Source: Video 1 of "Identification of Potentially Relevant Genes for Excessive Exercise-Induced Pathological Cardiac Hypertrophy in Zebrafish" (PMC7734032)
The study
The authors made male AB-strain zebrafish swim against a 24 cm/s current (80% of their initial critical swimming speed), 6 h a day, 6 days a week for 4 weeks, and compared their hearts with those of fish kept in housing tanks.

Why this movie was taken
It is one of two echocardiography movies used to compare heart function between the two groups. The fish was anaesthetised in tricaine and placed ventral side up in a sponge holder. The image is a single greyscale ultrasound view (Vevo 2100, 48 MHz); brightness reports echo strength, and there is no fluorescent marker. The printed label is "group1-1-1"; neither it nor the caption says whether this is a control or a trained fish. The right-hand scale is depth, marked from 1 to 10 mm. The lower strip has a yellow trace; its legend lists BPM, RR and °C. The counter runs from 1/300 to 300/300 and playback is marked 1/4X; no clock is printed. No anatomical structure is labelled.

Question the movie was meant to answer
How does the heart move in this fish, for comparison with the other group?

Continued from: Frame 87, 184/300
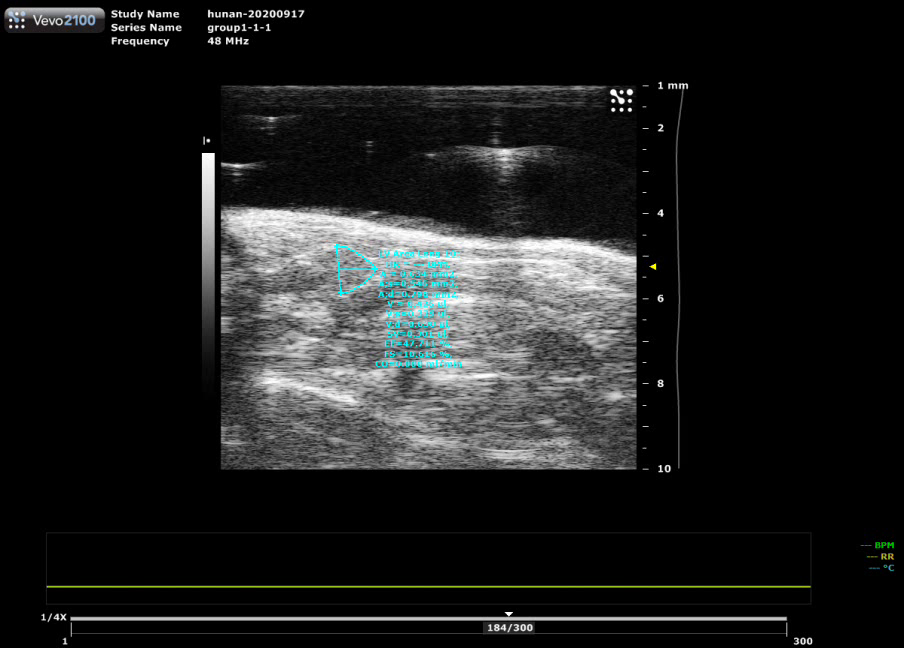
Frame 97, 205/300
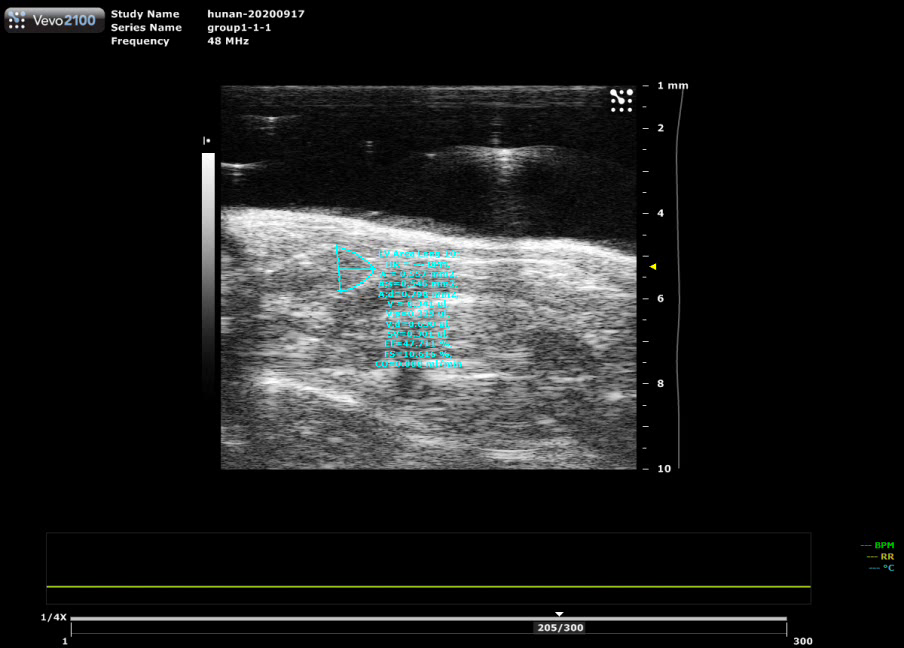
The ventricle finishes its recoil by about counter 188 and then rests. Visible tissue at its base stops changing and matches the pause of 79–111, and the fine echoes not covered by text settle into the same near-frozen pattern. The body wall and arch hold still. This is probably the interval between beats, when relaxed muscle receives little blood until the atrium contracts; a ventricle held short after ejection remains possible.

The outline's blurred area falls from about 0.63 to 0.56 mm² at the same nearly constant rate, now close to the listed systolic 0.55. A shrinking outline over motionless tissue shows that it is interpolated between a diastole drawn near 140 and a systole expected near 208.

The chosen systole would then fall in the resting phase, more than 20 counts after the recoil. Because the chamber also looked small through the first pause, its size there could still approximate end-systole, but the steady shrinkage is not ejection.

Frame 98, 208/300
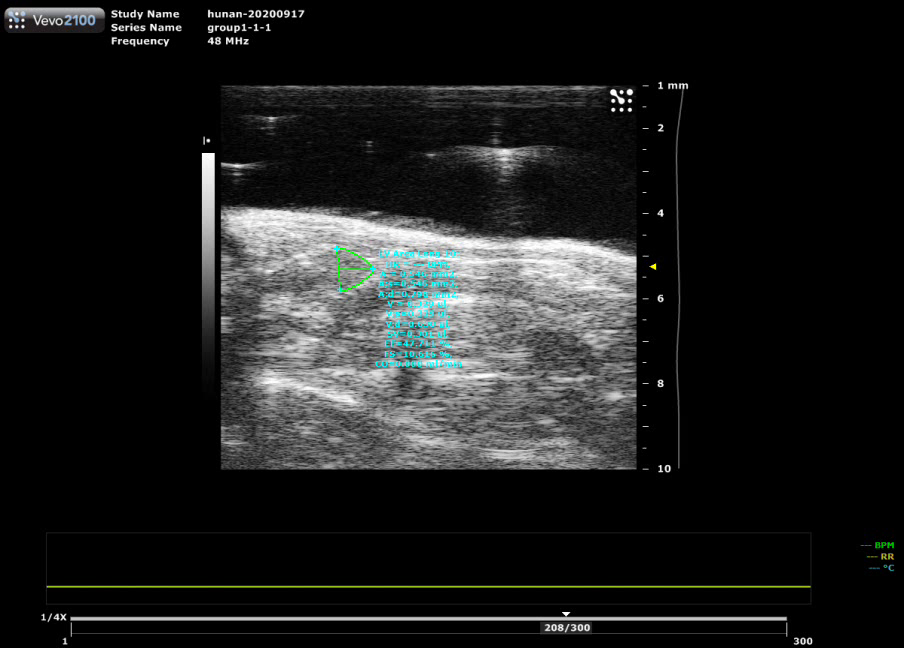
The ventricle remains at rest at the moment the investigators have taken as end-systole. Their outline now shows editing handles, and its blurred area and volume, about 0.546 mm² and 0.329 µl, match the listed systolic values. This is therefore almost certainly one of the two states they drew, and its arrival where the steady shrinkage predicted makes interpolation the best explanation for the outlines in between.

The tissue does not visibly change from 205 to 208 and has hardly changed since about 188. True end-systole would be expected before the recoil seen at 175–184, when the muscle was still short. The chamber may be about equally small now if it has not yet refilled, so the choice need not be far wrong for size. However, the base of this outline is about 23% narrower than the one at 144, with its deep end about 0.1 mm ventral to the oblique echo that bordered the earlier outline. The roughly 48% ejection fraction rests on where those two boundaries were judged to lie.

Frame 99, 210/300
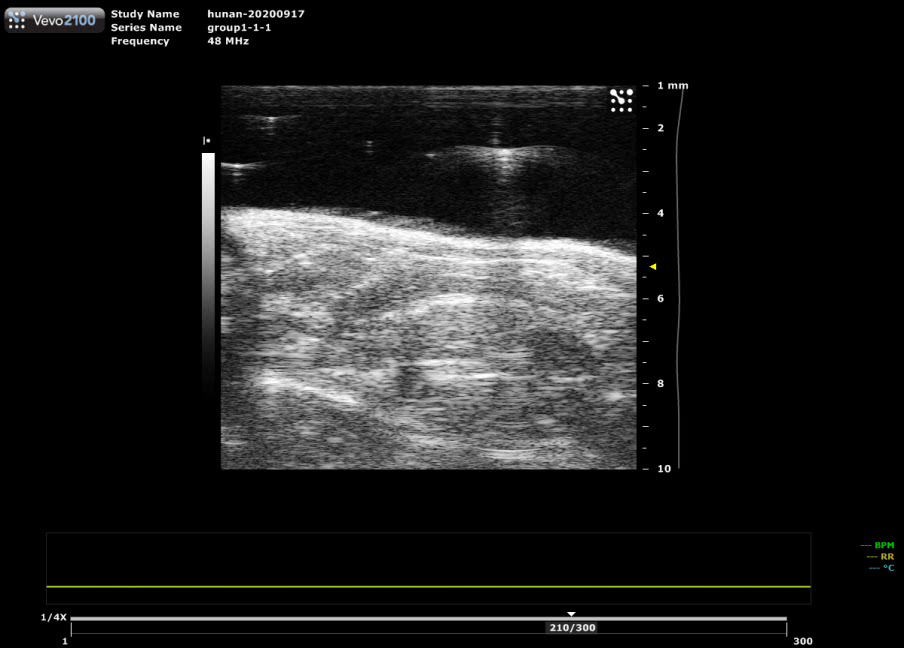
The ventricle is probably still resting, and small, now that the investigators' outline has gone. Its echo pattern matches the pauses at 1 and 79–111, including the faint weaker-echo chamber beneath the ventral wall and the open dark band beside its oblique deep edge. The two bordering echoes are about 1.17 mm apart, as they were in the previous pause. The removed text had hidden the band and arch, so their reappearance is not wall motion, and the body wall holds still.

Compared with the widest state near 137, this separation is about 10% smaller, whereas the outlines narrowed by about 23% at nearly the same place. The investigators may have followed a different inner border at systole, but I see no separate boundary where their deep side was drawn. The real narrowing in this plane, and hence the ejection fraction, could be smaller than listed. Filling has not visibly begun; on the timing of the first two beats it is due within about 10 counts.

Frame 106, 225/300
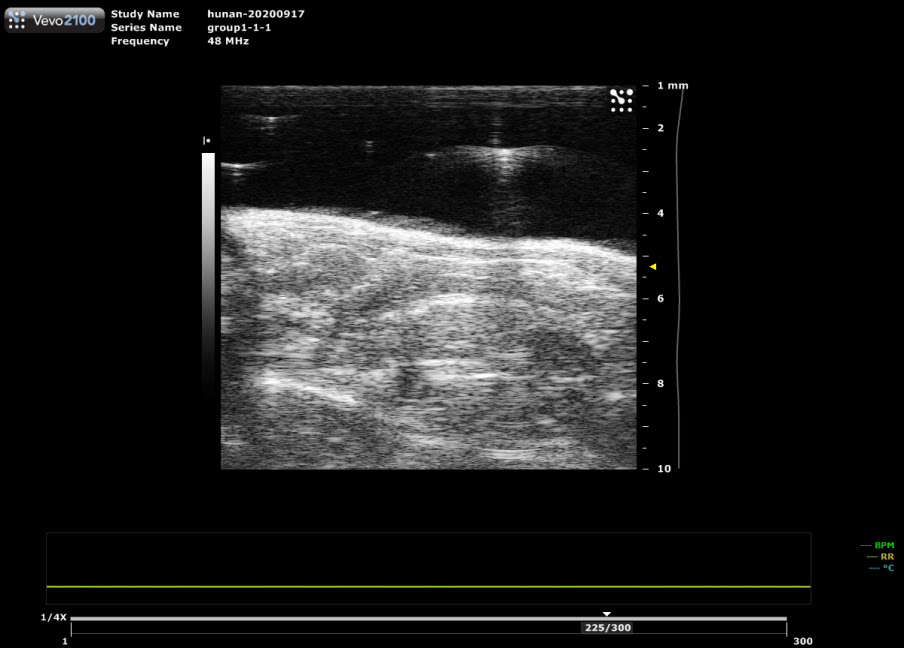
The ventricle begins to fill for the third time. It stays still until about counter 216, then its internal echoes change abruptly at 218–220, and a rounded, weaker-echo outline becomes clear by 222–225. Its oblique deep edge starts to move dorsally, while the ventral wall stays in its resting place and the body wall and arch hold still.

Filling began near 5 and 112–113 in the earlier beats, so the intervals are about 107 and 106 counts. Three such similar intervals from one phase of the beat indicate a regular rhythm, and random slippage of tissue through the imaging plane would not keep this time. The dark band pales as the chamber rounds up, for the third time, which supports an atrium emptying into the ventricle, though altered blood scatter could add to it.

The muscle had already recoiled at 175–184, so this rounding is not relaxation beginning after 208. It is more likely the atrial contribution that ends the pause.

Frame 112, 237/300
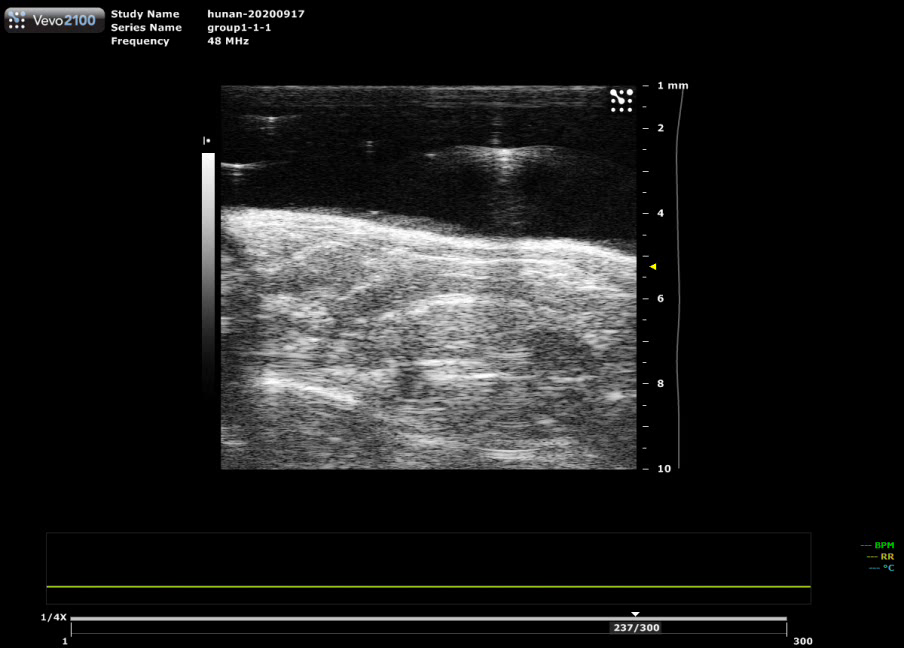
The ventricle continues to enlarge through its second step. The deep edge moves about 0.05 mm farther dorsally by about 228; then from about 231 the ventral wall steps outward toward the body wall. The separation grows from about 1.18 to 1.29 mm by 237, and a curved echo at roughly 4.7 mm depth now marks the ventral side clearly. The body wall and deeper arch hold still.

The same order, deep wall first and ventral wall about 14 counts after filling starts, has now appeared in all three beats. Blood pushed in by the atrium probably stretches the relaxed muscle first. The ventral step may complete filling, or may be the ventricle rounding up as excitation reaches it after the delay at the atrioventricular canal. The dark band darkens again once the ventral wall moves, as an atrium would when it starts to refill. This plane alone cannot separate late filling from the first stage of contraction.

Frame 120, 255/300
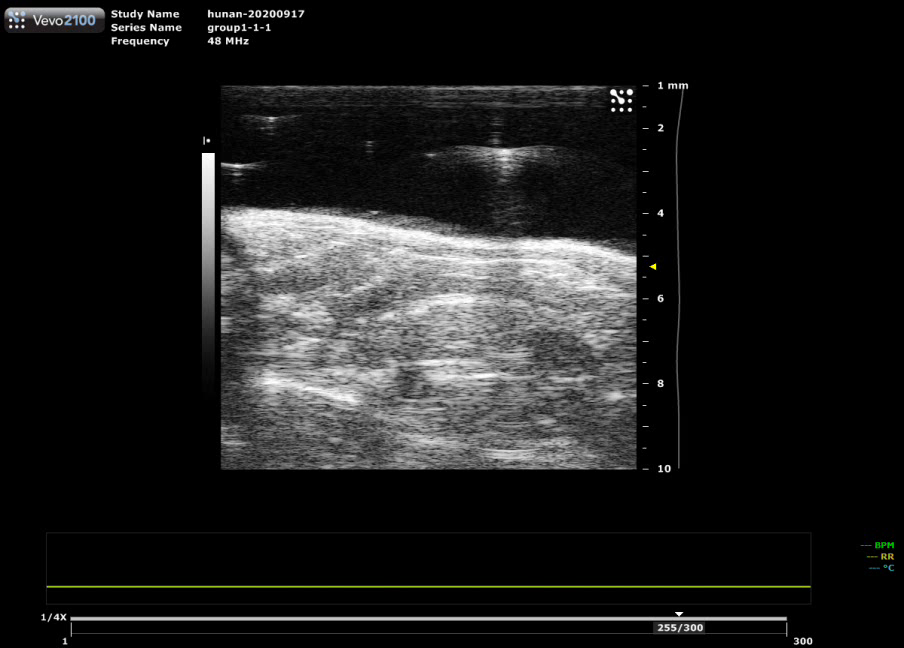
The ventricle reaches its widest near counter 241, about 1.30 mm between its walls, and then begins to contract. From about 245 the deep edge moves toward the ventral side while the ventral wall stays out, reducing the separation to about 1.23 mm by 253–255. Both walls slide along the body as in the earlier beats, and the body wall and arch hold still.

This is the third time that narrowing has followed the widest state, so ejection by shortening trabeculated muscle is the likeliest reading. The oblique edge becomes less continuous as it moves, probably because it meets the beam at a new angle. The dark band below it stays dark and slightly more open, as it would if the deep wall were drawn away from a filling atrium.

The widest states now lie near 29, 137 and 241, so successive beats differ by only a few counts. The rhythm is regular here, and the 30-count cycle can be set aside.

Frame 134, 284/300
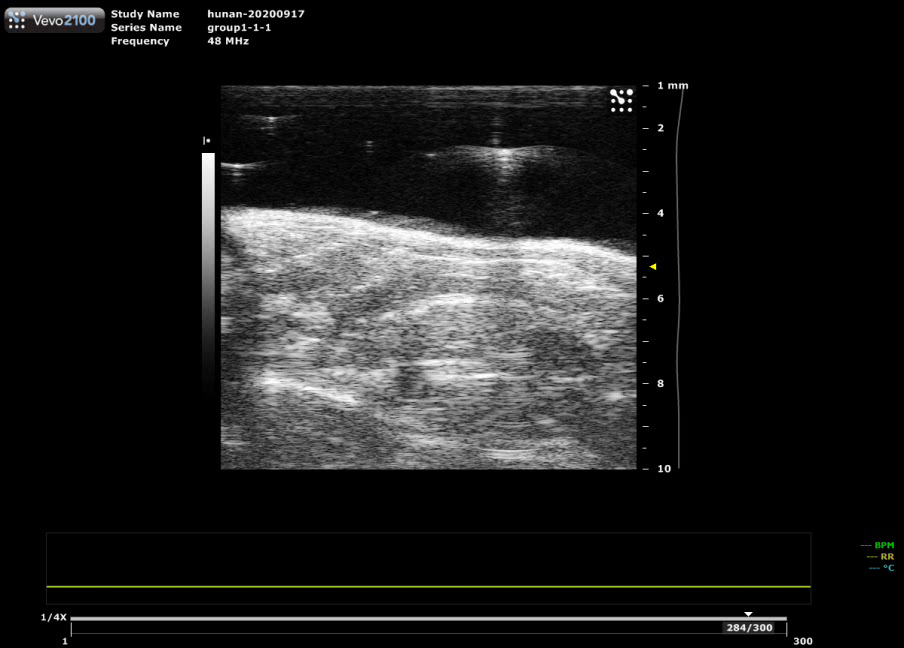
The ventricle completes its narrowing, holds short, and then starts to recoil. The deep edge moves ventrally until about counter 266–268, bringing the walls to about 1.19 mm apart, and the chamber then holds this size. From about 277 the ventral wall moves inward and the deep edge moves dorsally with it, a shift under way at 284. The body wall and arch hold still.

The contraction suspected at 255 is therefore real, but it is a gradual squeeze in which the chamber stays rounded, with no abrupt flattening. The hold probably covers late ejection, with the muscle still active, and the shared movement of both walls probably marks relaxation with little refilling. The recoil began near 65 and 175 before, so it returns after about 105–110 counts each time.

The dark band remains open throughout the narrowed state. An atrium collecting venous blood during ventricular contraction would explain this, but its wall cannot be traced and blood scatter alone could contribute.

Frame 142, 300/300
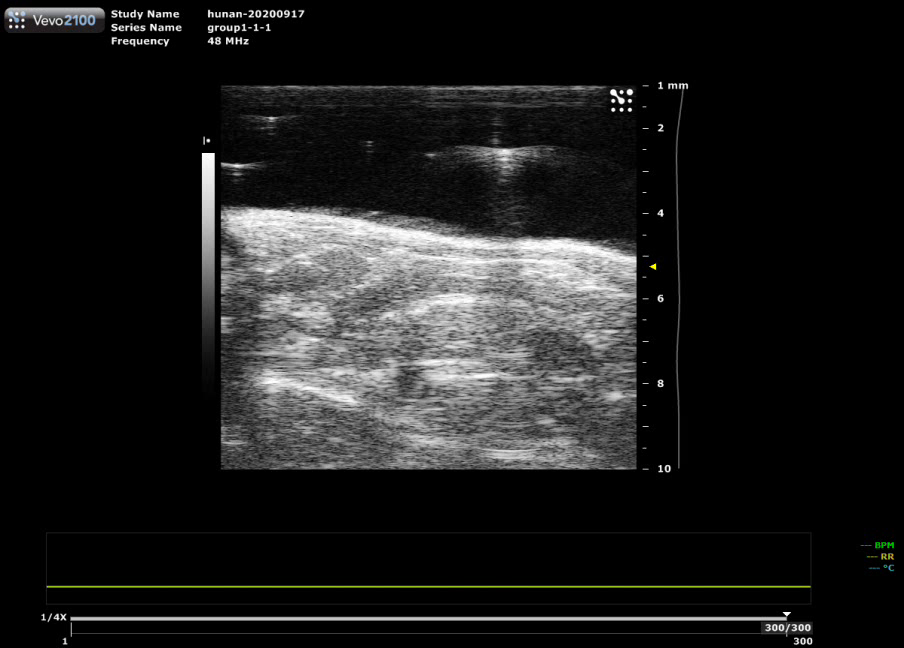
The ventricle finishes its third recoil by about counter 291 and ends the recording at rest, small and not filled. Its walls settle about 1.18 mm apart, its internal echoes become almost still, and the pattern resembles the pauses at 1, 79–111 and 188–216. The body wall and arch hold still. Relaxed muscle waiting for the atrium is the likeliest reading, although wall position cannot exclude sustained shortening.

Across the movie the heart shows almost three regular beats: two-step widening, gradual narrowing, a quick recoil and a pause. Filling starts near 5, 113 and 218, about 106 counts apart. No frame rate is shown; at the 141–200 frames per second used with a 50 MHz probe elsewhere (PMC5278526), this would be roughly 80–110 beats per minute, within the range reported under tricaine. The 48% ejection fraction remains a two-outline estimate. The narrowing of about 10% in this plane is smaller than the outlines imply, and this fish alone cannot show an effect of training.

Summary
An adult zebrafish heart pumps in series: a thin atrium fills a trabeculated ventricle, which ejects into the elastic bulbus arteriosus toward the gills. Excitation crosses the atrium, pauses at the atrioventricular canal, then triggers ventricular shortening. Here the probable ventricle, just beneath a ventral body wall that holds still, makes almost three regular beats about 106 counts apart. Each beat widens it in two steps: the deep edge moves first, near 5, 113 and 218, and the ventral wall moves outward about 14 counts later. It is widest, about 1.3 mm, near 29, 137 and 241. It then narrows gradually as its deep wall moves ventrally, swings back near 65–77, 175–188 and 277–291, and rests at about 1.18 mm with its internal echoes almost frozen. This order fits atrial filling, ejection, relaxation and a pause. The outline shrinking from 144 to 208 is software interpolation. A neighbouring dark band, which pales during filling, may be atrium.

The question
The movie answers this largely for rhythm and pattern, and partly for strength. The beat repeats closely, but its rate is uncertain because no frame rate is shown; at 141–200 frames per second, used with a similar probe (PMC5278526), it would be about 80–110 per minute. The investigators list area falling from 0.80 to 0.55 mm², stroke volume 0.30 µl and ejection fraction 48%. Their diastole near 141–144 is close to the widest state, but their systole at 208 falls in the resting phase, after the recoil. The second movie, labelled group 2, lists an ejection fraction of 28%, with its systole drawn before the recoil, so the two figures may not compare the same phase. Cardiac output and valve flow cannot be read. The group is unknown, and one fish shows no training effect.

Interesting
1. The ejection fraction may be overestimated. The outlines narrow by about 23% across the base, but the wall echoes there come only about 10% closer; with the listed 10.6% shortening, the same geometric model would give about 27–28%. The echoes may be outer borders and the true lumen may shrink more. Confidence is moderate; blinded tracing of every frame in two perpendicular planes would test it.

2. The ventricle may fill mostly by atrial contraction. It stays small and still for about a third of the cycle, then enlarges abruptly. In other adult zebrafish atrial contraction dominates filling (PMC5278526), but a ventricle held in contraction could also look still. Confidence is moderate; Doppler at the atrioventricular valve with an ECG would separate these.

3. The second widening step may be the start of contraction. The ventral wall moves outward about 14 counts after filling begins, as a ventricle might when it rounds up around trapped blood, or this may be late filling. Confidence is low; a simultaneous ECG and imaging of the outflow valve would decide.

